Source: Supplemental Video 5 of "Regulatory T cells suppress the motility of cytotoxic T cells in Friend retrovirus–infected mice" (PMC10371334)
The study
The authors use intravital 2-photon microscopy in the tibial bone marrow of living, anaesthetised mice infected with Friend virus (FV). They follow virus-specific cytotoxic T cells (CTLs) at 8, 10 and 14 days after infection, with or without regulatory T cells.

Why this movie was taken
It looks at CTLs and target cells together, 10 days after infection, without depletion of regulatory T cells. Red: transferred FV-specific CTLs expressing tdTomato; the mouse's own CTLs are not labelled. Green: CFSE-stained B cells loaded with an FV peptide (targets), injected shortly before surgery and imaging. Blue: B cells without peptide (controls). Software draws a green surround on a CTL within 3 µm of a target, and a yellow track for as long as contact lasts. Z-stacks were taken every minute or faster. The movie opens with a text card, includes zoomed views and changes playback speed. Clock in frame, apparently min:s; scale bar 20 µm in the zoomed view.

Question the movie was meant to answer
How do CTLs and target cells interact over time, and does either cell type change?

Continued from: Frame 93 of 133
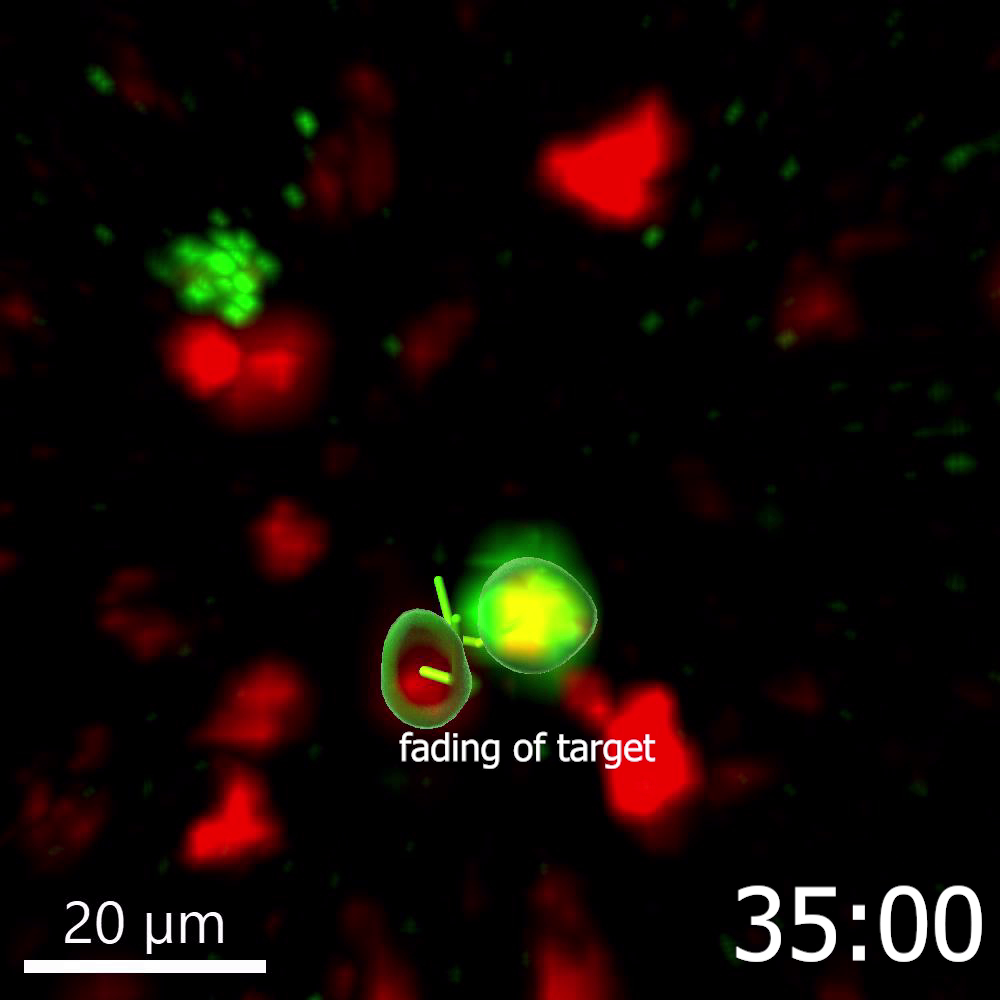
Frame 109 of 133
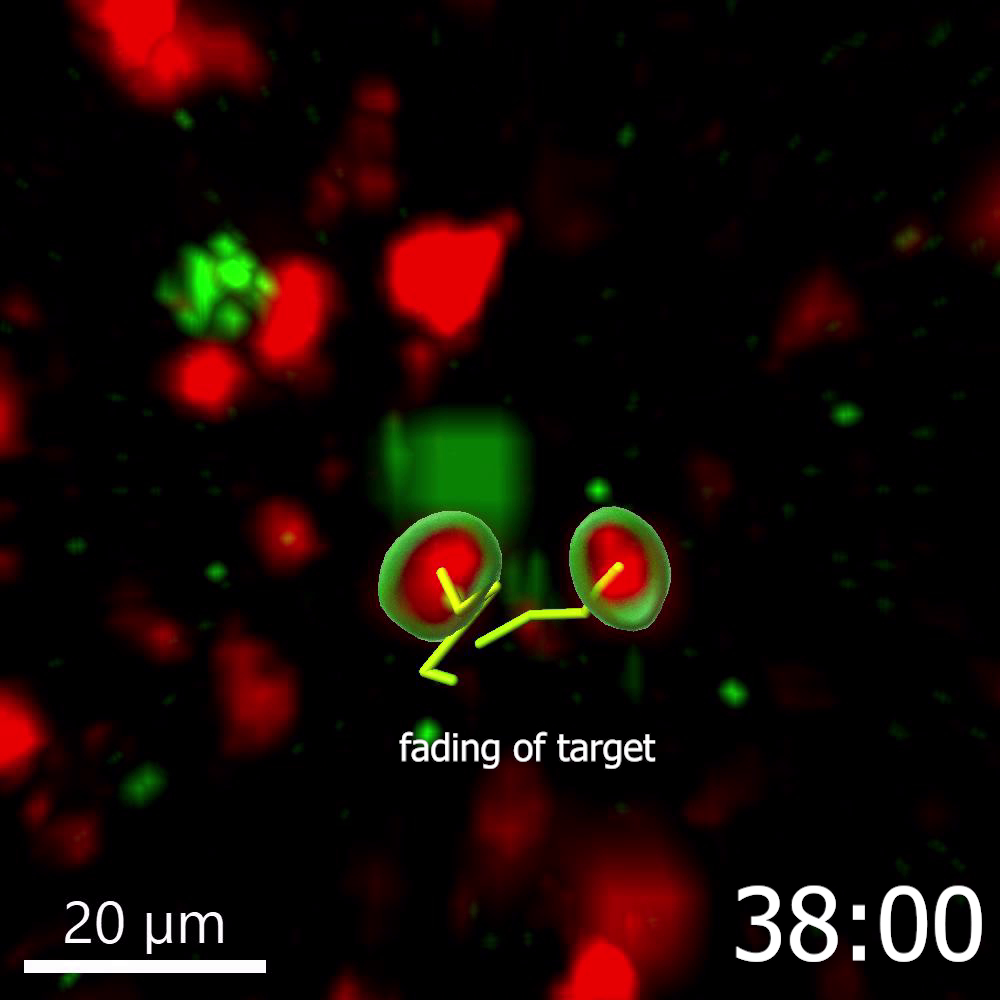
The main target has lost nearly all its bright CFSE body, which fits death but does not prove it. At 36:00 only small CFSE patches overlap the two marked CTLs, and by 37:00 little remains between them. Fast early loss would fit failing membranes or fragmentation after perforin–granzyme attack.

A dim, diffuse CFSE patch, however, appears about 12 µm from the target's last clear position at 36:00 and by 38:00 has grown and brightened to about 11 µm across, beside one CTL. Dispersing remains should not gather and brighten like this, and the even, soft-edged signal looks more like a cell at the edge of the imaged depth. That cell could be the target sinking or rising out of view, although the target had never moved more than about 5 µm in a minute before; a different CFSE-bearing cell is equally possible.

Both CTLs have stayed marked since 33:00, at least five minutes and longer than any earlier mark, though they drift to about 15 µm apart. One lies several micrometres from the patch in projection, so its mark may follow faint remnants. Most of this contact time came after the CFSE had already fallen.

At the separate pair, two tdTomato bodies now stand apart, favouring a second CTL. The fragmented CFSE body stays bright after about 30 minutes.

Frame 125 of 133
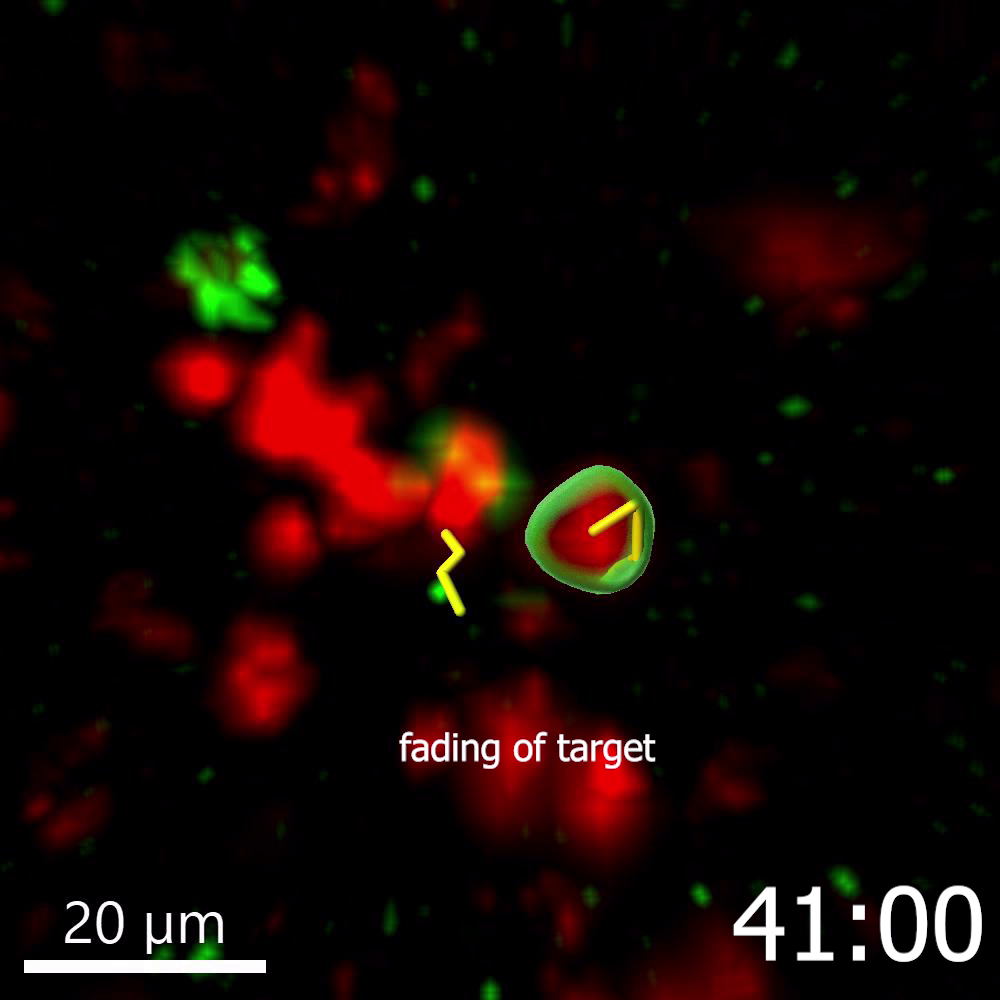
The dim CFSE patch fades and becomes uneven, hollow-looking at 39:00 and only a faint rim around a CTL by 41:00. If it is the damaged target, continued protein leakage or fragmentation would fit. The patch brightened before it faded, however, so depth change is still possible, and "fading of target" is the authors' reading.

The CTLs stay engaged as the signal declines. One crawls about 8 µm onto the patch and was marked from 33:00 to 40:00. It loses its surround at 41:00 despite overlapping CFSE, perhaps because the software no longer detects the dim target or the cells differ in depth. The other drifts off, then turns back and remains marked, making this contact at least eight minutes. These marks outlast the earlier ones, but only their first one to two minutes came before the target's CFSE fell, so they do not show that a long contact was needed to kill. The later minutes could be CTLs holding on to a dying cell or its remains.

More CTLs crowd near the fragmented body at 39:00–40:00, then stretch toward the fading target. By 41:00 a small gap separates them from that body, which stays bright after about 34 minutes, so prolonged association alone did not erase CFSE.

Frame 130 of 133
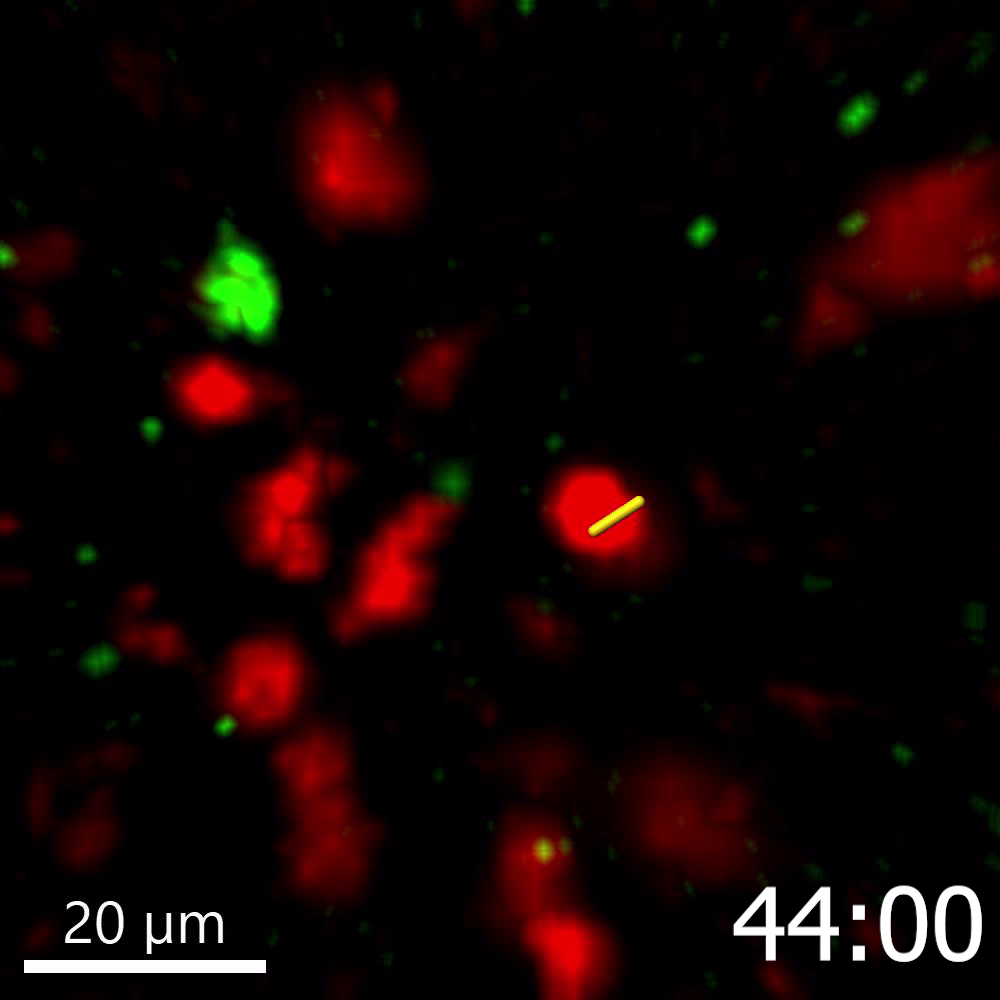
Only traces that may belong to the main target remain, and its CTLs are losing contact. CFSE still overlaps one rounded CTL at 42:00, shrinks to part of that CTL and a faint streak by 43:00, and at 44:00 leaves a spot about 3 µm across at the tip of an elongated CTL. This stepwise decline fits fragmentation and continued protein leakage, with the spot perhaps a remnant; uptake of debris by the CTL is only a guess.

The last marked CTL loses its surround by 42:00, ending roughly eight to nine minutes of contact, yet it stays almost in place. The crowd nearby loosens into individual cells, which would fit loss of an antigen stop signal, but the cells that touched the target have not left.

Elsewhere, a diffuse CFSE-bearing cell appears at 42:00 and a bright one at 43:00, each gone a minute later. Cells can therefore leave the imaged volume quickly, so disappearance alone cannot prove killing. The fragmented body dims and rebrightens, still present after about 37 minutes.

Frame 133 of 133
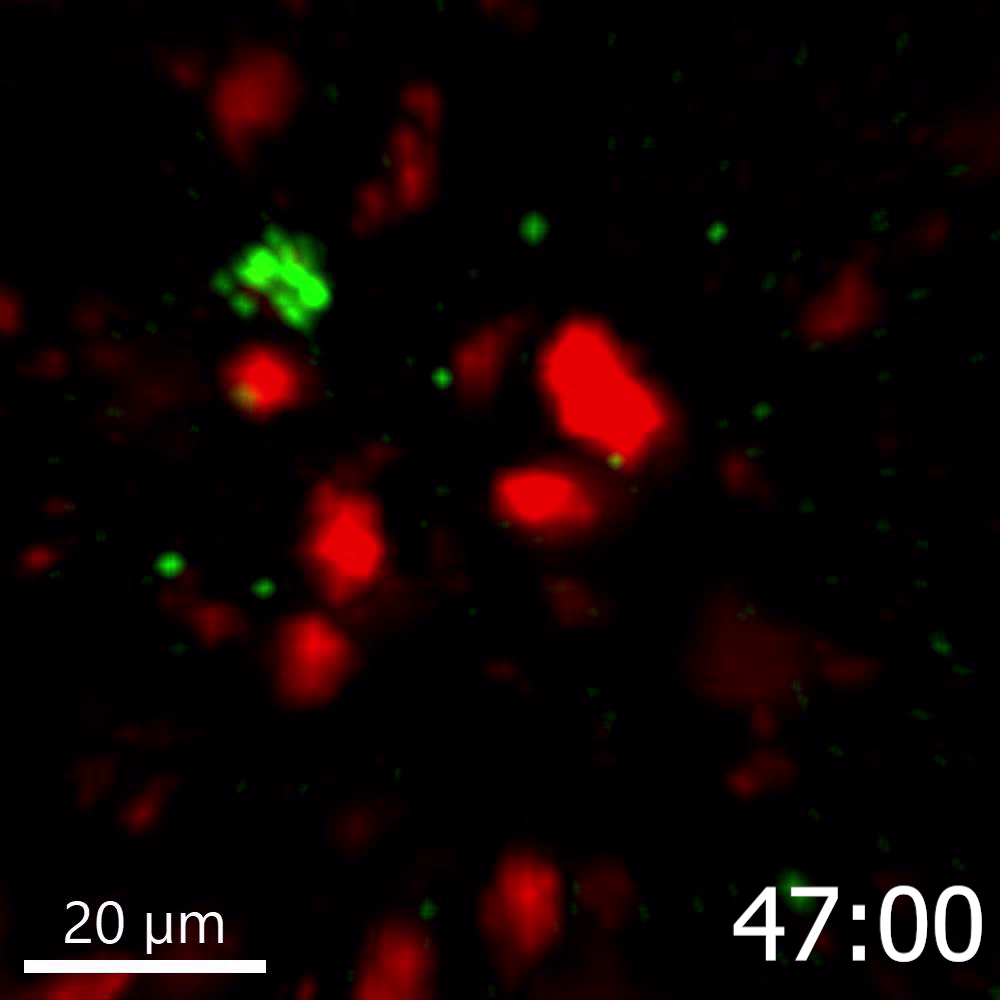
The encounter ends with no recognisable target left, and its CTLs do not scatter. The faint CFSE spot stays at the elongated CTL's tip at 45:00, then is gone as that CTL rounds up by 46:00. A separate CFSE patch overlaps another CTL at 46:00 and has disappeared by 47:00; it could be a remnant, but I cannot trace its origin. No bright body has returned for over ten minutes, which favours death over a brief depth change, without excluding departure: two other CFSE-bearing cells appear at 45:00 and vanish within a minute.

The last contact track is cleared by 45:00, no new contact is marked, yet the CTL that made it stays nearby, and another CTL joins or overlaps it by 47:00. Lingering could reflect slow recovery from the stop signal.

The fragmented body persists after about 40 minutes near a CTL. Seven marked contacts, some probably repeats by the same CTL, preceded the loss and fit cumulative killing. Without a damage reporter one decisive hit remains possible, and B lymphoma cells are described as dying in that yes/no fashion (PMC8410835).

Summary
CTLs patrol infected marrow and probe cells for viral peptide on MHC class I; from other work, recognition can trigger perforin–granzyme killing. From 0:00 to 21:00, several tdTomato CTLs approached, overlapped and left one CFSE-bearing target while it extended and withdrew protrusions. Its CFSE signal nearly doubled by 4:00, probably as it came further into the imaged depth. None of these approaches was marked as contact. Five marked contacts came and went between 22:00 and 30:00, some simultaneous, without visible leakage; the first two may be one CTL, since tdTomato stayed at the target's base between the marks. Two CTLs were marked together from 33:00. The target's CFSE was strong at 34:00, clearly reduced at 35:00 and nearly gone by 37:00. The two CTLs stayed marked for about seven to nine minutes, mostly after this fall. A dim patch about 12 µm away, possibly the damaged target, brightened until 38:00 and faded by 41:00; the last faint spot was gone at 46:00. This sequence fits membrane failure and fragmentation after CTL attack, but departure from the imaged depth remains possible. Several CTLs lingered at 47:00. Nearby, a fragmented CFSE body persisted throughout, with a CTL close by for about 40 minutes.

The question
The movie answers partly. It clearly shows CTLs meeting one target repeatedly, singly and in pairs, with seven contacts marked from 22:00 to 33:00 (frames 57–86), although returning or briefly undetected CTLs may be counted more than once. The target changes: strong CFSE at 34:00 falls at 35:00 and only traces are left by 44:00 (frames 91–130). CTLs alternate between movement, stretching and rounding, with no visible damage. Death, and cumulative damage as its cause, are not established. There is no death or damage reporter and depth is unresolved. The target was about as dim at 0:00 as at 35:00, and in the study's Supplemental Video 3 a surviving target's CFSE fell and recovered about fivefold within minutes. Here no bright body returned for over ten minutes, which favours lasting loss. One target, with no peptide-free control in view at any time, cannot show specificity.

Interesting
1. A fragmented CFSE body persisted while accompanied by a CTL for about 40 minutes, first moving with it as a pair, and was never marked as a contact. It could be a resistant target, a phagocyte holding remains, or autofluorescence. Association is fairly certain; identity is not. Macrophage and B cell markers, a caspase reporter and spectral imaging would separate these.

2. CFSE fell within one to two minutes of two CTLs being marked together, about 13 minutes after the first marked contact. Earlier hits may have primed the target, as in solid tumours where sublethal hits add up; but B lymphoma cells are described as dying in a yes/no fashion (PMC8410835), so one decisive hit is also plausible. The timing is clear, the cause uncertain. Calcium and caspase reporters in targets, with perforin-deficient CTLs, could show whether damage accumulates.

3. CTLs lingered after target loss, and a CFSE spot sat at one CTL's tip at 44:00–45:00. This could mean slow recovery from the stop signal, and membrane capture from the target. Lingering is moderately sure; capture is speculative. CTL calcium imaging, a target membrane dye and flow cytometry of recovered CTLs could test both.

